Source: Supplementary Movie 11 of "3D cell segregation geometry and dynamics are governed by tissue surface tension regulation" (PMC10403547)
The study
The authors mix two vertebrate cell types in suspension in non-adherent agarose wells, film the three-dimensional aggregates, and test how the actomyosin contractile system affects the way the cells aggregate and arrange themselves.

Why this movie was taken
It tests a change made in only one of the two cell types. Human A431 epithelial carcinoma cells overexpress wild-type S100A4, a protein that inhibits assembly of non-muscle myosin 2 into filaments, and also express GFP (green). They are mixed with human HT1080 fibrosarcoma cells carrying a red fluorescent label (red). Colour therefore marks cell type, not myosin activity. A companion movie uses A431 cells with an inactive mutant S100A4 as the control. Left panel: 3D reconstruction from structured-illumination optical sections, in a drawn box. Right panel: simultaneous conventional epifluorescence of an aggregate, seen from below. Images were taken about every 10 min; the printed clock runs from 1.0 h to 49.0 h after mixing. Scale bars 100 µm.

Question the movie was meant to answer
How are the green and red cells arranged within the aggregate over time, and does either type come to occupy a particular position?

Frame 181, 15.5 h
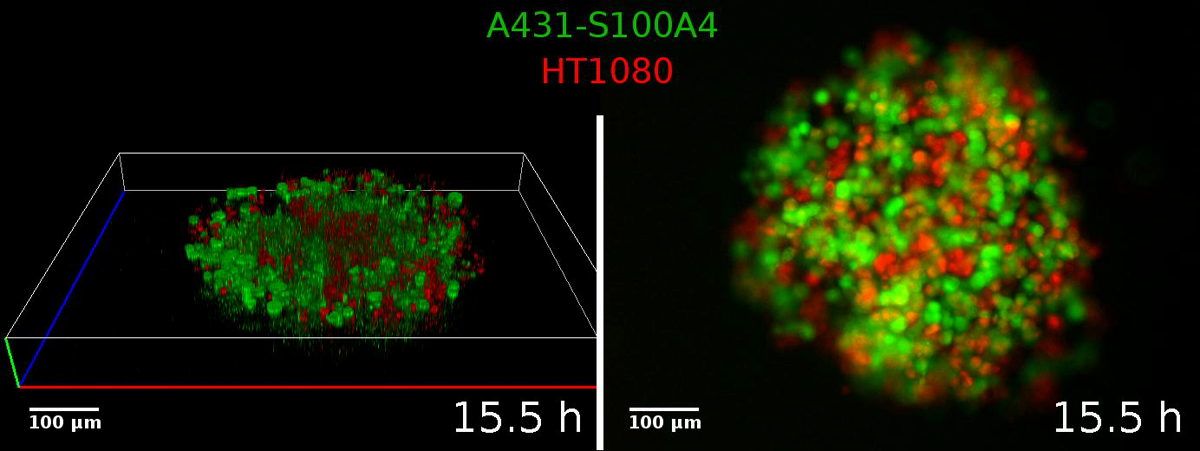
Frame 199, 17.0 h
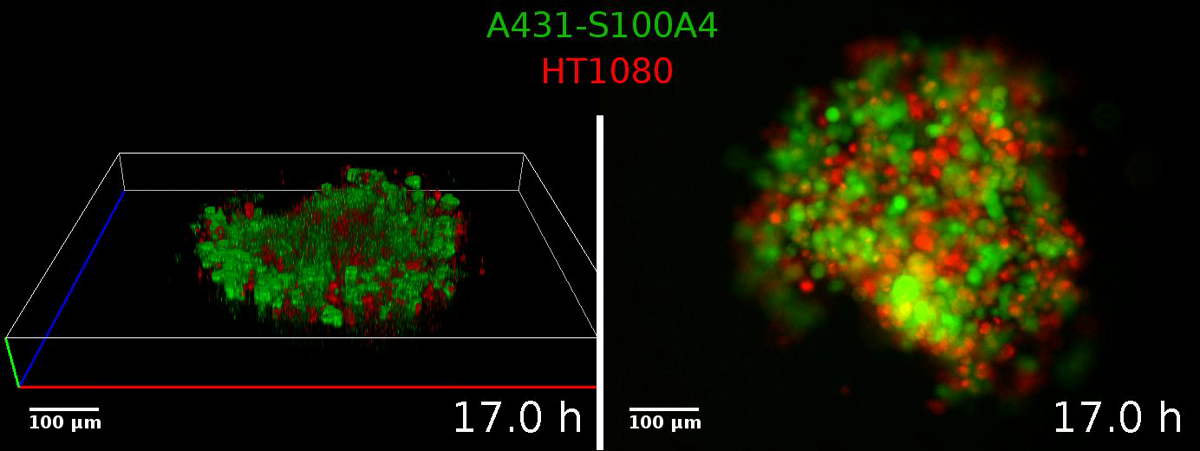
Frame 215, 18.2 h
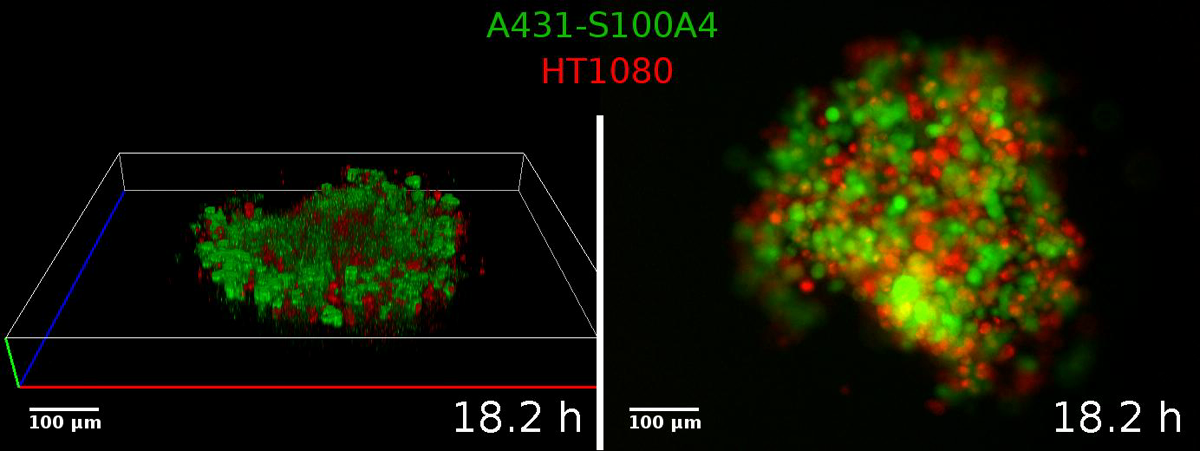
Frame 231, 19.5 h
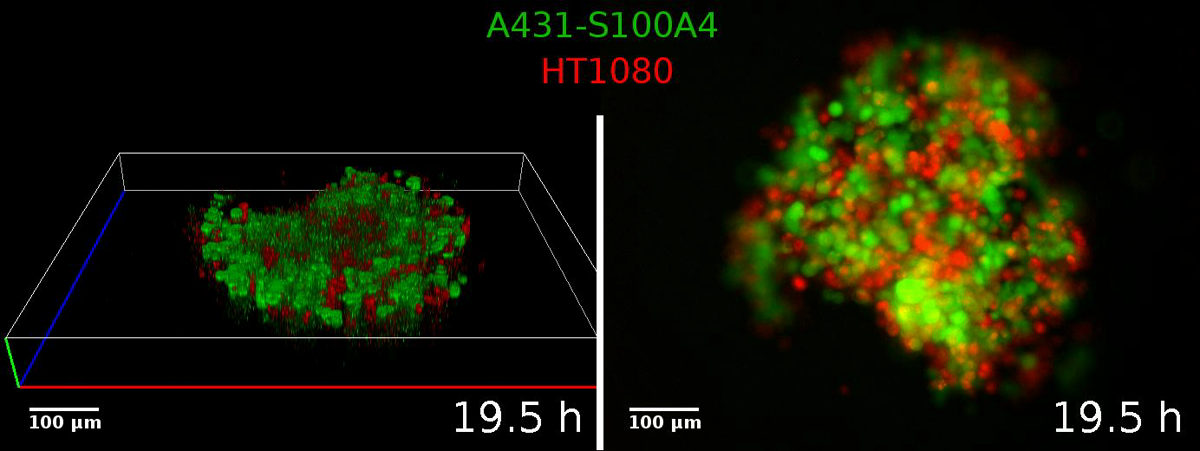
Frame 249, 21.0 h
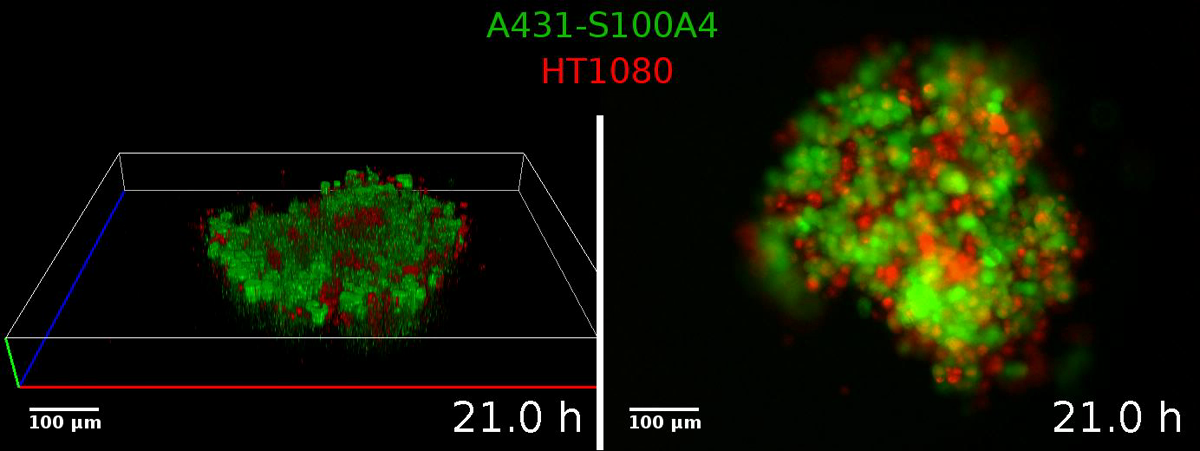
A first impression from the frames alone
HT1080 cells gain the margin during the abrupt inward fold, so their outer position may start by being left behind and not by gradual sorting. Seen: the margin withdraws sharply between 15.5 and 16 h, and HT1080 dominance of the outline rises from about half to about 70% by 17 h, then does not increase. Isolated HT1080 cells lie just outside the new edge, including a bright one beside the indentation from 17 to about 20 h, and HT1080 cells later form a chain along that edge. Inference: a cohesive A431-rich mass may pull in and leave weakly attached HT1080 cells at the free surface, which would set the outer layer by a tissue-scale mechanical event. Tilt of the sheet could bring the same cells into view.

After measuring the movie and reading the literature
Inward fold not shown to set outer layer
In one mixed clump of two human tumour cell lines, fibrosarcoma cells became commoner at the edge before, during and after one side folded in, so the fold is not shown to have put them there.

The lead says that HT1080 cells acquire the outer position when one side of the A431-S100A4 aggregate folds in abruptly, by being left behind. The test it needs, following single cells through the fold, cannot be done here: there is one aggregate, one fold, and a new picture only about every 80 min although the clock runs in 10-min steps.

What is seen. The south-west margin withdraws in one picture change, after retreating slowly for hours. The HT1080 share of the rim, at a low threshold, is 0.39 at 1 h, 0.53 just before the fold, 0.61-0.65 after it and 0.77 at the end. That rise starts before the fold and outlasts it, and the fold step is the fourth largest of 17 early changes. At a higher threshold the picture is kinder to the first reader: the largest gain is at 13-18 h, and it nearly plateaus afterwards. So timing depends on how deep an edge is measured.

At the notch the HT1080 share jumps to about 0.9 and falls back within about five hours. A few more small red objects lie detached after the fold than before, and hardly any green ones, which favours leaving or shedding. Yet the vacated area is essentially dark by 16.9 h, and the bright red cell beside the indentation appears to have sat near the edge, in almost the same place, before the fold. It is therefore not evidence of movement from inside to outside, in either direction. The tissue also tips and blurs there, so a different face may be in view.

Two other aggregates could be measured. The control indents at 13-23 h with no net rim gain, then gains most at 23-28 h during its fastest shrinkage. Colour-swapped Movie 4 gains fastest just after it indents. Neither has a step tied to infolding (0 of 2), but both suggest that enrichment goes with compaction in general. Concave edge stretches were not detectably richer in HT1080, a weak test.

I prefer ordinary sorting during compaction (about 65%); cause is inferred. Stranding gets about 12%, and tilt or focus the rest. The paper already reports HT1080 enveloping normal A431 and describes the S100A4 mixture as inverted; nothing read there treats the fold. Its own Fig. 5d shows HT1080 tufts around this aggregate. Searches found no report of fold-driven stranding, but that matters little without a demonstrated effect.

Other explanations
1. Left behind by the pull-in (first reader): about 12%. For: high-threshold step, notch jump to ~0.9, red-majority dim remnant in the swept area at 15.5 h (73% v 40% before), 3-5 small red detached objects against 1 green afterwards. Against: the swept area is empty one picture later (0.2% red, 0% green); notch share drops by 20.9 h; the rim outside the notch also rises 0.53 -> 0.58 -> 0.65; within the main movie area loss does not predict rim gain (lag 0 rho 0.14, p 0.41); no matching step in the indenting control.
2. Tilt or focus revealing another face: about 23% as the main source of the fold-timed part. For: the far lobe blurs and an overlapping bright mass appears at the notch. Against: not separable in one projection; it does not explain the long trend.
3. File cadence: established as the reason for the apparent 10-min sharpness; cannot create the long trend.

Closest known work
PMC10403547 (opened, nearest): same cells and movie; HT1080 envelops normal A431. It differs in claiming inversion with S100A4 and in not discussing the fold. PMC8129100 (opened, passages): neuron-astrocyte 3D cultures contract and sort; in its model the sheath depends on relative attraction while contraction is similar. Different cells, no fold. PMC7788919 (opened, passages): E-cadherin-null ES cells lie outside first, later reversed; no fold. PMC3925315, PMC8389523: search openings only, not opened. What would be left as new is fold-driven stranding, which these data do not establish.

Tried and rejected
Step against line at two thresholds: mixed, depends on threshold. Sector share: local jump, depends on sector limits. Swept-area residue: red-majority for one picture, then empty. Lagged area-loss tests: null in the main movie, some positive in the control, uncorrected. Concavity against convexity with a rotation null in 3 movies: 1 of about 97 pictures below 0.05 (Movie 4, 9.5 h); pictures are not independent and the test is weak, so it only fails to support an effect. Detached-object count: more red after the fold, against my reading, but few objects and one suspected overlay. Patch matching 0.82 against a null of 0.64 at the fold: patches partly match but I did not make cell tracks. Positive control for the rim measure: the visible HT1080 shell in Movie 4 is recovered. Withdrawn: 'bright cell travels with the margin' and 'climbs steadily' in Movie 4.

